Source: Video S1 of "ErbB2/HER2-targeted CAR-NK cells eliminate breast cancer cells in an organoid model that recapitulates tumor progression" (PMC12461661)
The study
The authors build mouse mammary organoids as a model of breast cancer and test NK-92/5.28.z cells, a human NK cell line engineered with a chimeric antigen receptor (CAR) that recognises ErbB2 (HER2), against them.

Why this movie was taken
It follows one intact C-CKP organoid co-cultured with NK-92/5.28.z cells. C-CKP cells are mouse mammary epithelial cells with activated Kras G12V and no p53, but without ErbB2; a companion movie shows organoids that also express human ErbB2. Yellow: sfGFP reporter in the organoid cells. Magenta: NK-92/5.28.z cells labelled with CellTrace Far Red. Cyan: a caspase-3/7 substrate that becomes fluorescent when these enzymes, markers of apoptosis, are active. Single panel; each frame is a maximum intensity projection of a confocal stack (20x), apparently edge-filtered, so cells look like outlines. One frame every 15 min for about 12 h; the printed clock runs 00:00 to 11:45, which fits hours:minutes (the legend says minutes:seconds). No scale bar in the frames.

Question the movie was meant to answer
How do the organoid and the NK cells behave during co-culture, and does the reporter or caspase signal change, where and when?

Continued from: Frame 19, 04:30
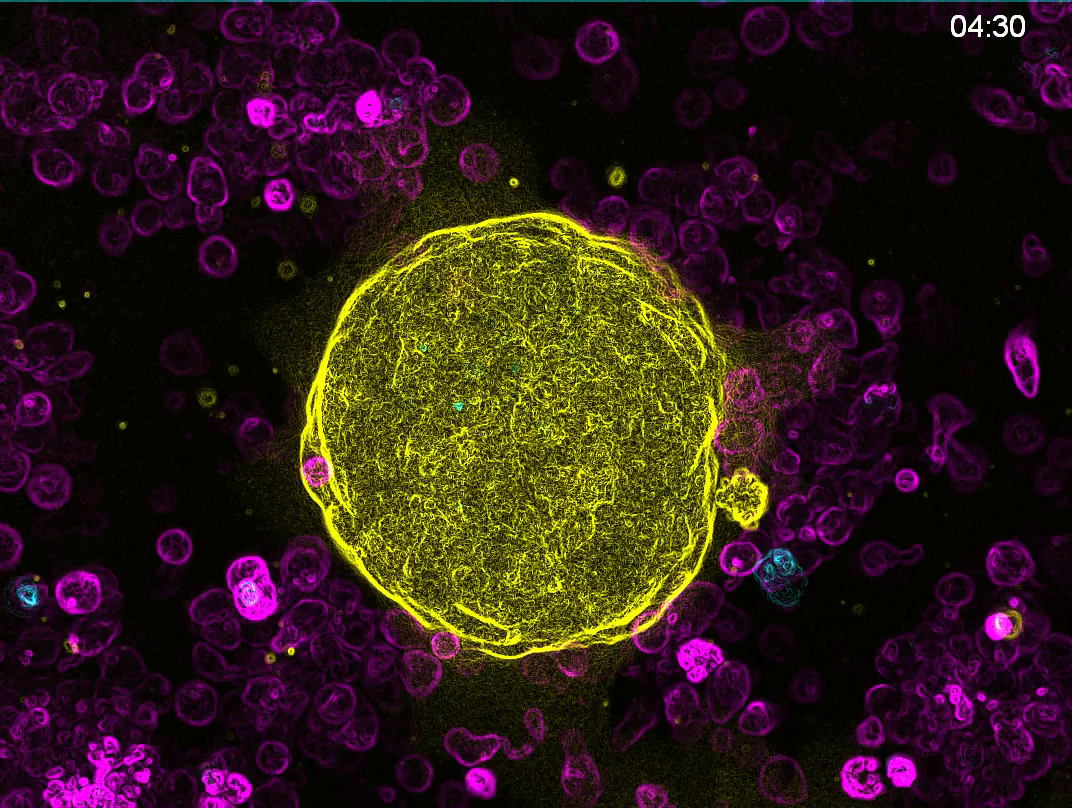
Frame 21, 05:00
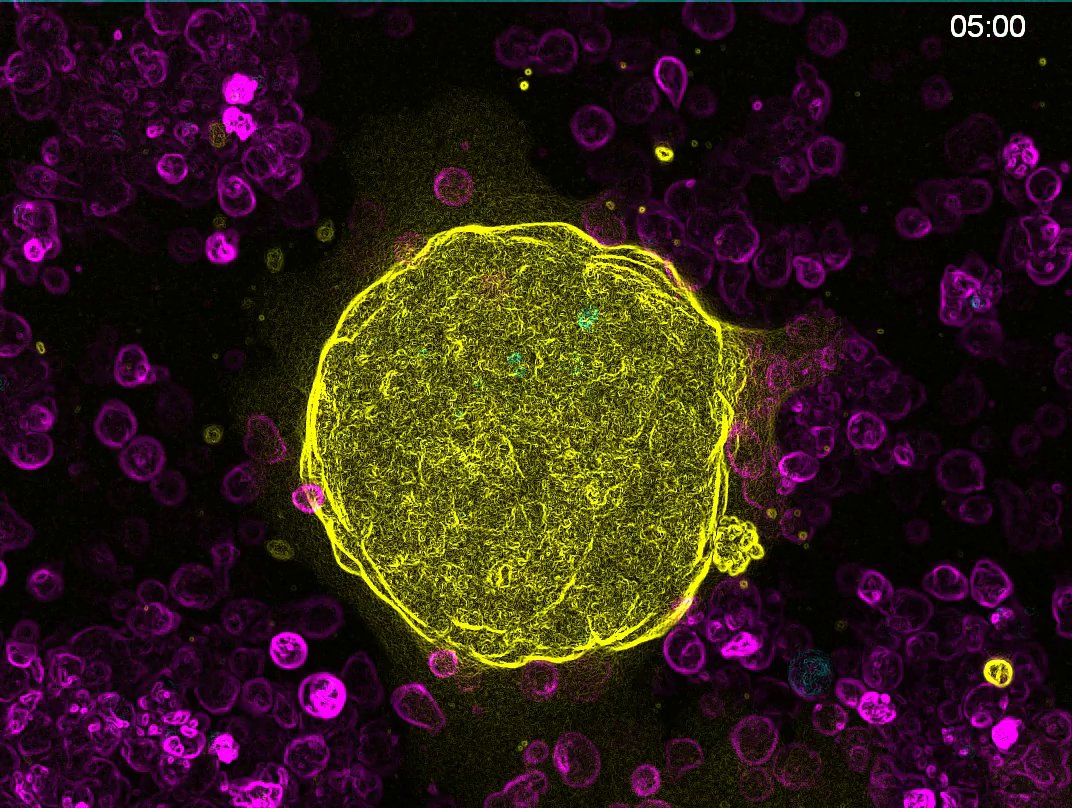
The epithelium is clearly spreading and displacing the NK cells next to it while keeping its core intact. Its sfGFP-positive sheet reaches farther above the organoid and covers almost half again as much area as at 04:30; on the right it tapers into a web with a sharp, concave edge facing the NK cells. Such arcs often form where a thin cell sheet is held under actomyosin tension between anchor points. Cell aggregates on adhesive surfaces are known to send out such a monolayer around themselves (PMC5691206). The main outline widens too, to about 20% more area than at the start, and its upper border becomes scalloped without loss of sfGFP. NK cells thin out where the sheet advances, probably because it displaces them or offers them little to hold.

The lobed body moves a short way along the rim but stays beside it, still sfGFP-bright and caspase-negative. An NK cell overlaps it at 04:45 and is gone by 05:00, with no visible consequence.

Inside, the compact caspase spot fades, a neighbouring focus persists and a new one appears near the upper right border at 05:00, suggesting scattered single-cell deaths. The left-pocket NK cell shifts toward the outer edge while the lower one holds, again without local caspase.

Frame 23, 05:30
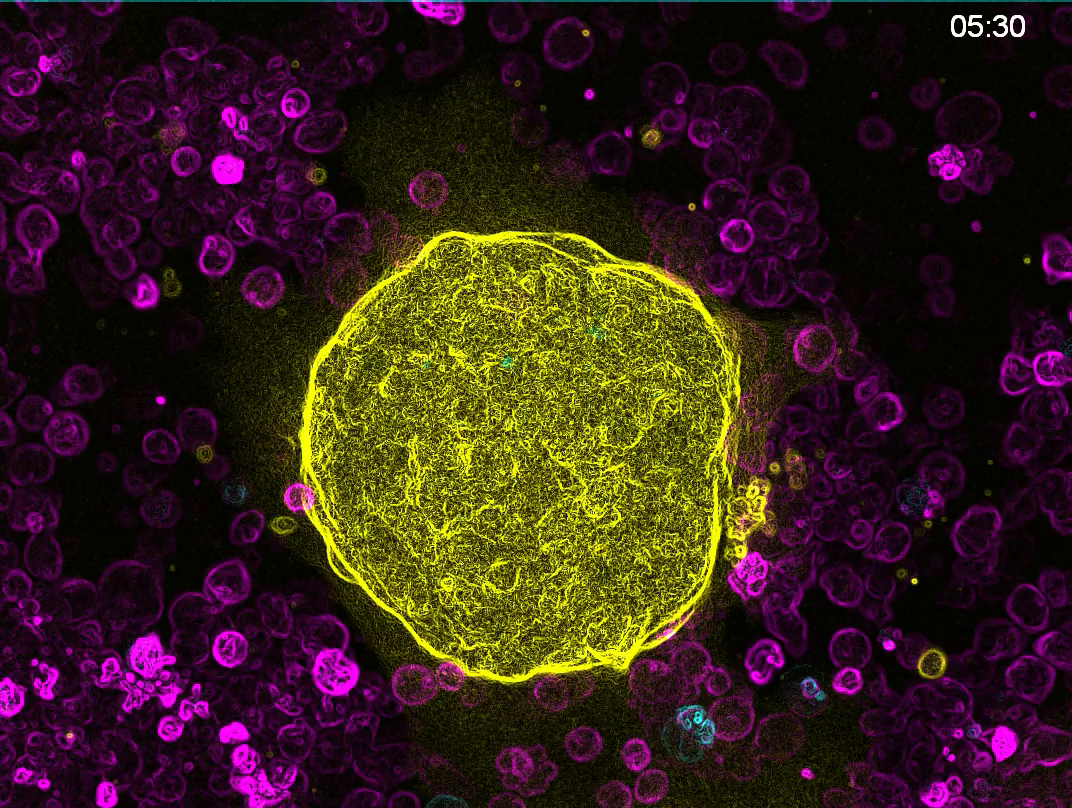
The shed body is breaking up while the epithelium keeps its bulk intact. The lobed cluster is still compact at 05:15, with one vesicle split off, and by 05:30 lies as a string of small sfGFP-positive vesicles along the rim. This makes a dying cell or its debris likelier than the living, blebbing cell I allowed at 04:30. It still shows no caspase-3/7 signal, and though a lobed NK cell now sits at its lower end, the blebs came first, so nothing shows that this cell caused the death.

Inside the organoid, the upper-right focus fades and only faint spots remain. Its main border stays continuous and strongly sfGFP-positive and keeps widening slowly, while the outer sheet extends farther up and left, probably through continued spreading.

The left-rim and lower-edge NK cells hold on, still without local caspase. Among the effectors, activity increases: one cell below the organoid brightens and looks fragmented, and several dim ones appear, all without visible sfGFP. These are probably NK cells dying in culture, so apoptosis now falls more visibly on the effectors than on their potential targets.

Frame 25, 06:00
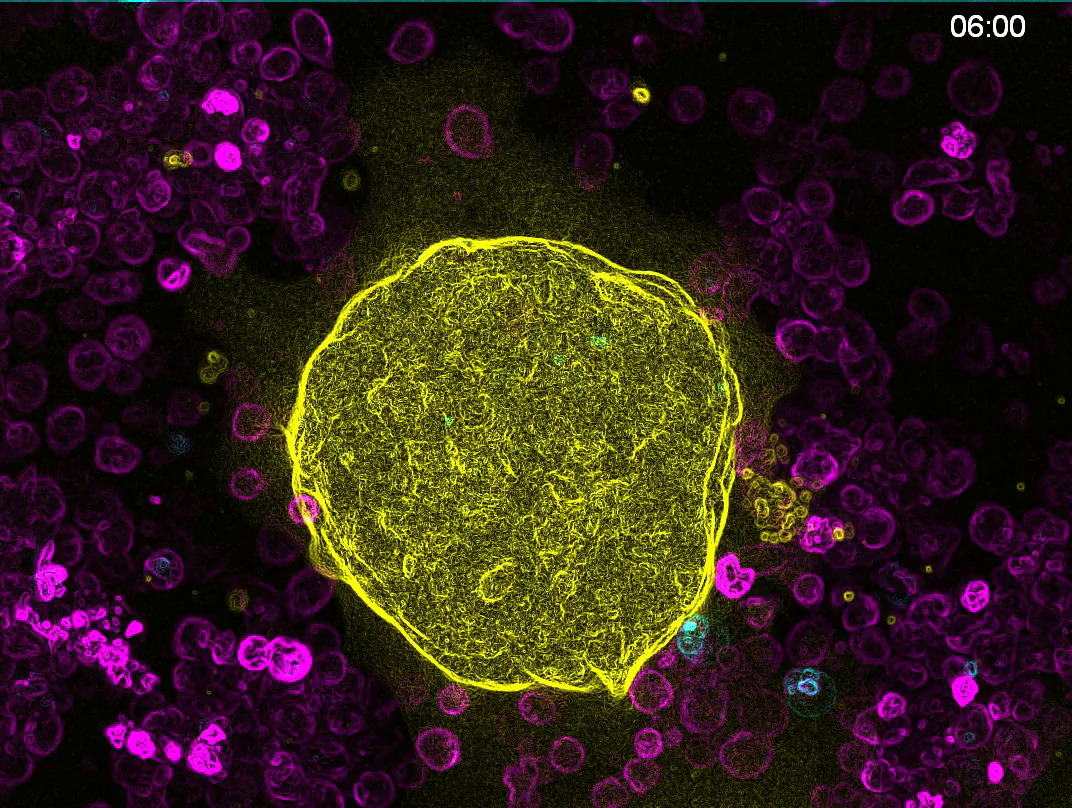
The epithelium keeps spreading and pulling on its surroundings while its few internal deaths stay isolated. Its lower tip sharpens into a point, a small spike lengthens on the left edge, and the sfGFP-positive web on the right extends a strand at 05:45, then pulls back. Such changes fit protrusion alternating with actomyosin contraction. The organoid keeps its sfGFP, and its main outline now covers close to 30% more area than at the start, probably by flattening onto the substrate.

The upper-right caspase-3/7 focus has brightened again, so the fading I reported at 05:30 was temporary. A fainter focus appears inside the right rim at 05:45 and persists. The left-rim NK cell still holds without local caspase.

The shed body's vesicles disperse away from the rim among NK cells, supporting its identity as debris. A caspase-positive cell now abuts the lower right rim, but it lacks visible sfGFP and similar cells lay farther out earlier, so it is probably a dying NK cell. To the lower left, CellTrace-bright fragments spread with little caspase, perhaps remains of NK cells that lost or never gained the signal.

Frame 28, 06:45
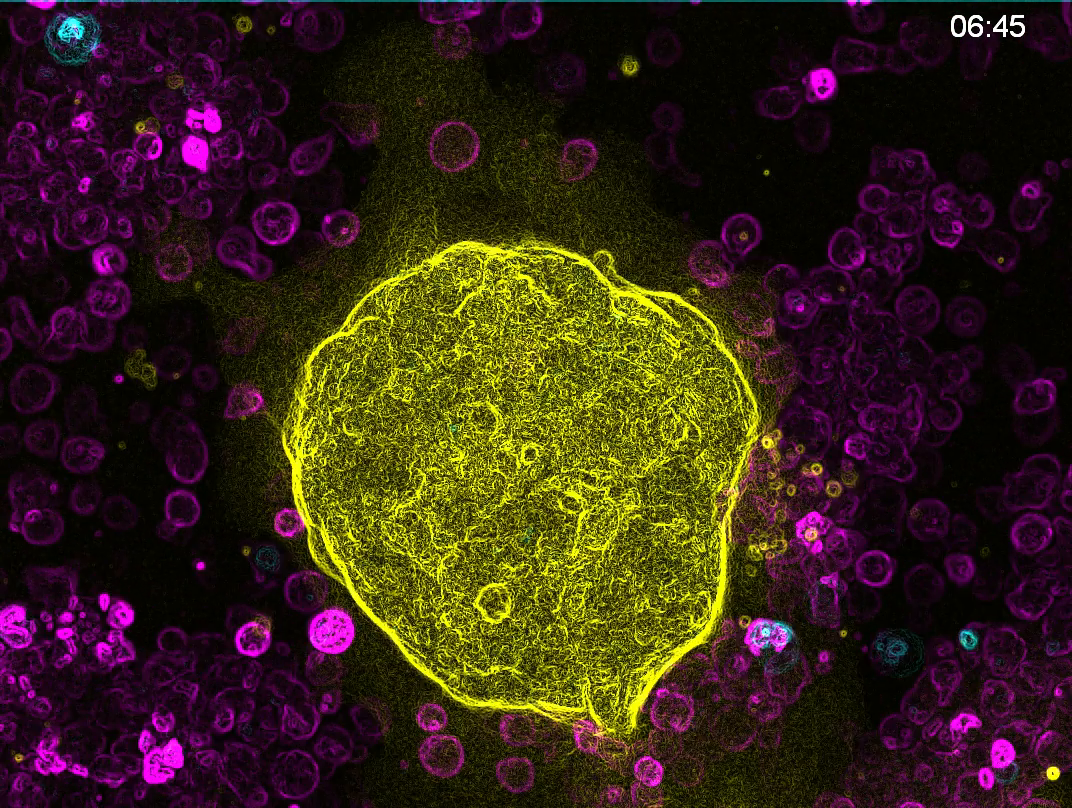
The epithelium is remodelling under tension and widening faster as its internal apoptosis subsides. Its main outline gains about 6% in area within 45 minutes. Its lower tip lengthens and broadens into a forked cone, its right flank bulges outward and the notch in its upper right border deepens, as expected if some edge cells protrude while others contract. A small round sfGFP-positive bud appears beside that notch at 06:15 and persists without caspase-3/7 signal; it could be a bleb or a cell starting to extrude. Rounded outlines sharpen inside, perhaps cells rounding for division, or vacuoles.

Scattered caspase foci remain in the upper interior through 06:30, then nearly vanish, while sfGFP stays strong. The left-rim NK cell finally slips just outside the border after long, apparently harmless contact.

The shed vesicles round up, spread and thin out among NK cells; one overlaps a CellTrace-bright cell, by uptake or superposition. The caspase-positive cell that abutted the rim has moved off by 06:15, leaving the border intact, and another appears far from the organoid. Neither shows sfGFP, so detectable death still falls mainly on probable NK cells.

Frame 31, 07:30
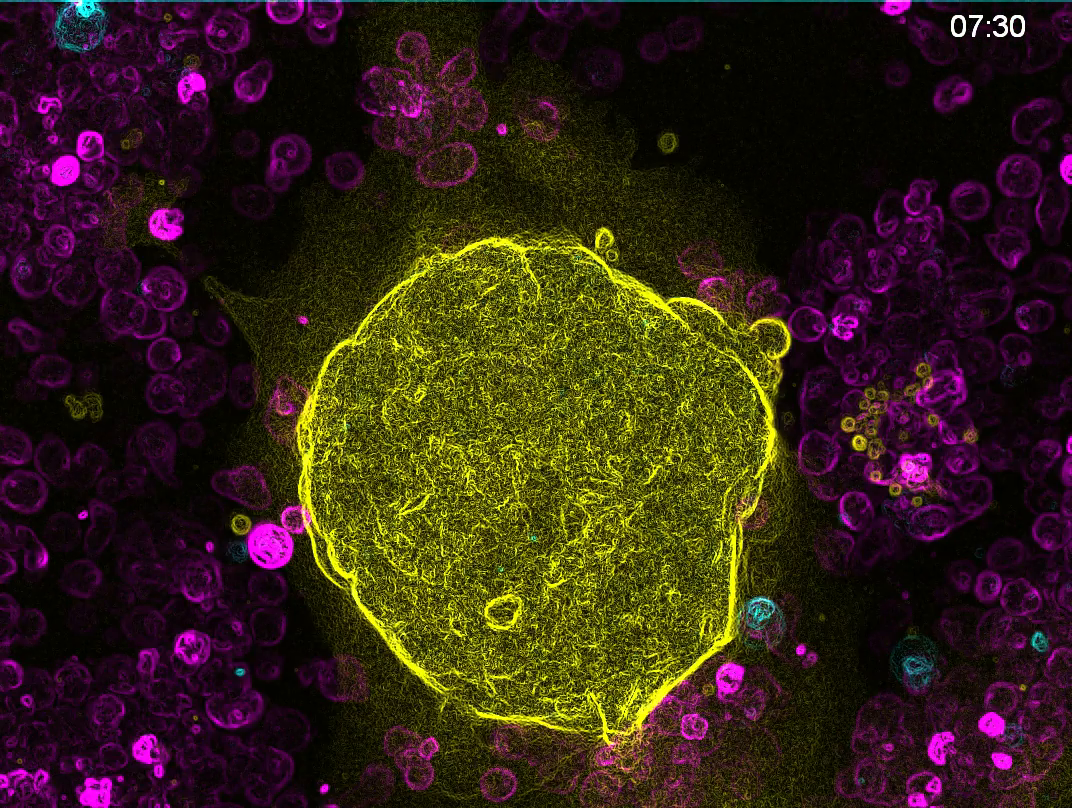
The epithelium's edge is becoming unstable at the upper right, while the rest of the organoid keeps widening and stays strongly sfGFP-positive. A smooth dome swells there by 07:15 and persists, joined by a round bud at 07:30, and the older bud beside the notch lengthens into small vesicles. Cortical tension could drive this blebbing. An NK cell presses against the dome at 07:15 and others lie beside it at 07:30, so an attack is possible, but no caspase-3/7 signal accompanies the blebs and the interior retains only specks.

The main outline now covers more than 40% more area than at the start. The outer sheet ends in a concave edge running to a pointed tip at the upper left, as expected for a thin sheet spreading between adhesions. NK cells gather on or over it above the organoid. A large CellTrace-bright cell presses against the left rim, then detaches without visible injury, and another lodges in an indentation of the right flank.

The shed vesicles move outward with an NK cluster, perhaps adhering to it. One internal ring persists without dividing, favouring a vacuole or small lumen over mitosis.

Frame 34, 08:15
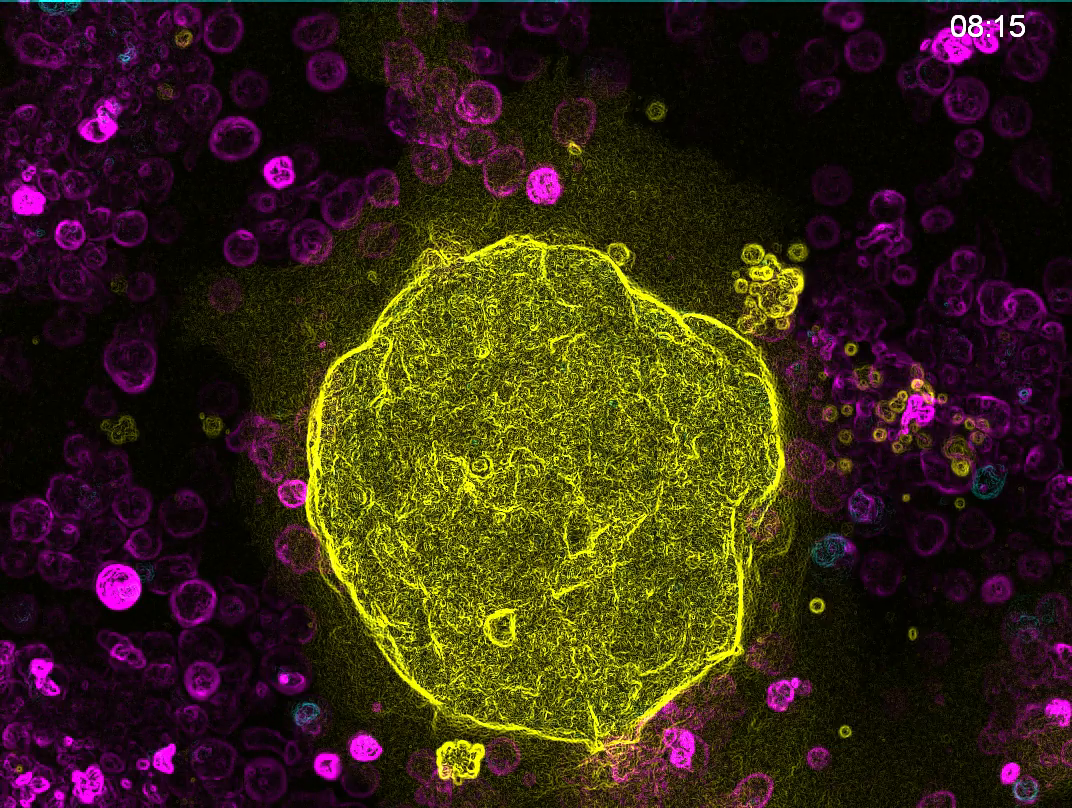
The epithelium is now losing individual cells or large fragments from its edge while sealing behind them. The upper-right bud becomes a cluster of sfGFP-bright blebs by 07:45, separates by 08:00 and moves farther out as a group of vesicles. A second lobed body appears at the lower border at 08:00 and lies just outside by 08:15. This repeats the sequence seen from 04:15, so the bud I described at 07:30 was probably a dying cell being extruded, not only local edge instability. Neither body shows caspase-3/7 signal, which fits caspase-independent death or activity below detection. NK cells touched the upper site just before the blebs detached, and a lobed NK body lay beside the lower site at 07:45 and against the new blebs at 08:00. A lytic hit is therefore possible at both, but proximity alone cannot prove it.

The rim stays continuous and the interior nearly caspase-free, apart from a faint focus in the upper-right dome at 08:00. At the upper left, the narrow sheet tip broadens, as expected for active spreading. The NK cell lodged in the right flank and a small CellTrace-bright cell at the left rim hold throughout without local damage, while caspase persists mainly in scattered, probable NK cells.

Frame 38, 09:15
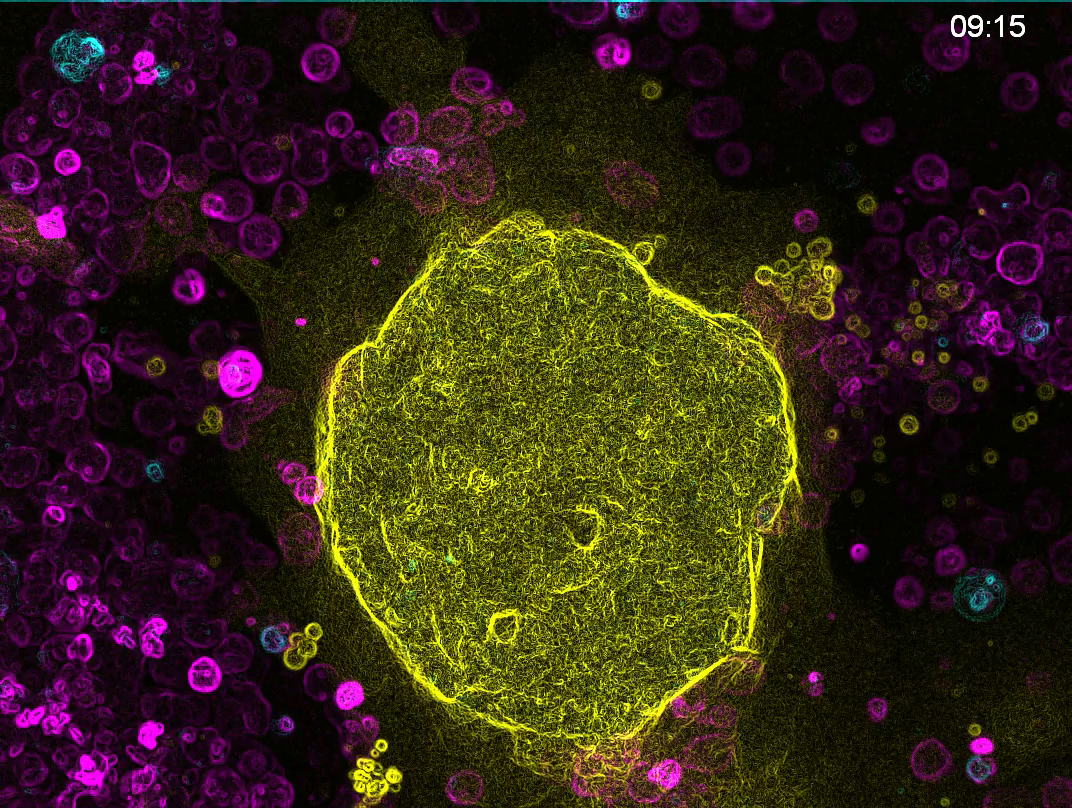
The epithelium keeps remodelling its edge without losing its bulk. The pointed lower tip is gone by 09:15, replaced by a rounder, frayed border where NK cells overlap a faint sfGFP web, probably because a protrusion retracted or spread thin. The upper-left sheet widens and nears another sfGFP-positive strip at the far left, whose origin is unclear. The upper-right dome merges into a continuous contour, so that edge has stabilised.

The shed bodies loosen into smaller vesicles without clear caspase-3/7 signal, consistent with fragmenting cells. One drifts away from the lower border; a second vesicle chain nearby by 09:00 may have split from it. A caspase-positive body beside that chain resembles one already among the NK cells, so it is not evidence of a new epithelial kill.

The NK cell in the right-flank indentation stays put and shows a weak caspase speck from 09:00, so it may be dying there while the rim around it holds. Two small CellTrace-bright bodies linger at the left rim without damage. Inside, a small caspase focus appears at 09:00 and persists, while the rounded internal profiles remain undivided, supporting vacuoles or lumens. Brighter caspase signals remain among probable dying NK cells.

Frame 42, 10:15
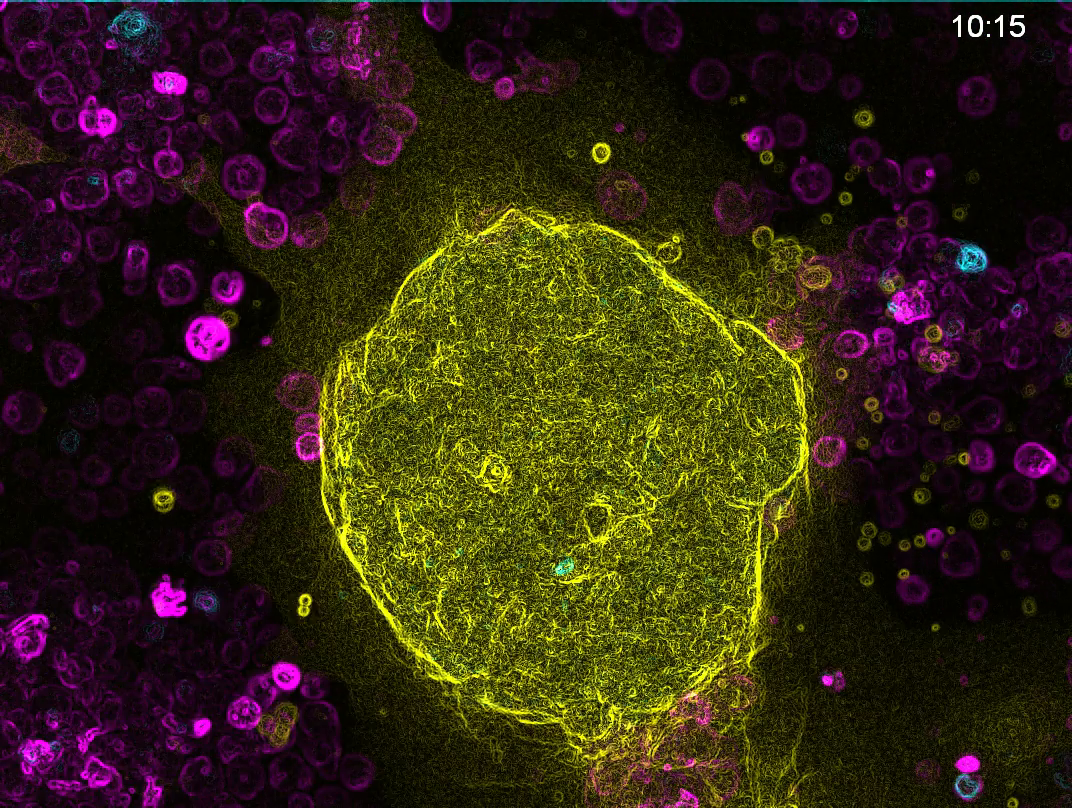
The epithelium's outer sheet now behaves like migrating cells, while its core survives. At the upper left, a thin sfGFP-positive strand connects, or nearly connects, the sheet to the far-left strip at 09:45. The strip then has the tapered, branched shape of a spread cell; by 10:00 the link is broader, and by 10:15 it is discontinuous again. Protrusion and retraction explain this far better than leakage, though the strip could be a separate cell. Fibrous strands also spread from the frayed lower border under clustered NK cells.

A caspase-3/7 focus appears in the lower interior at 09:45 and persists, away from the 09:15 focus and from any visible NK cell, so it is probably another isolated death. One internal ring vanishes by 09:45, perhaps a collapsing vacuole or lumen.

NK bodies remain at the left rim, and a large CellTrace-bright cell touches the sheet edge and leaves, without local caspase or a breach. The NK cell lodged in the right flank also stays; its weak caspase speck is still visible at 09:45 and then fades, again without spread into the epithelium. Few NK cells now lie close to the organoid except in these pockets. The upper-right debris disperses.

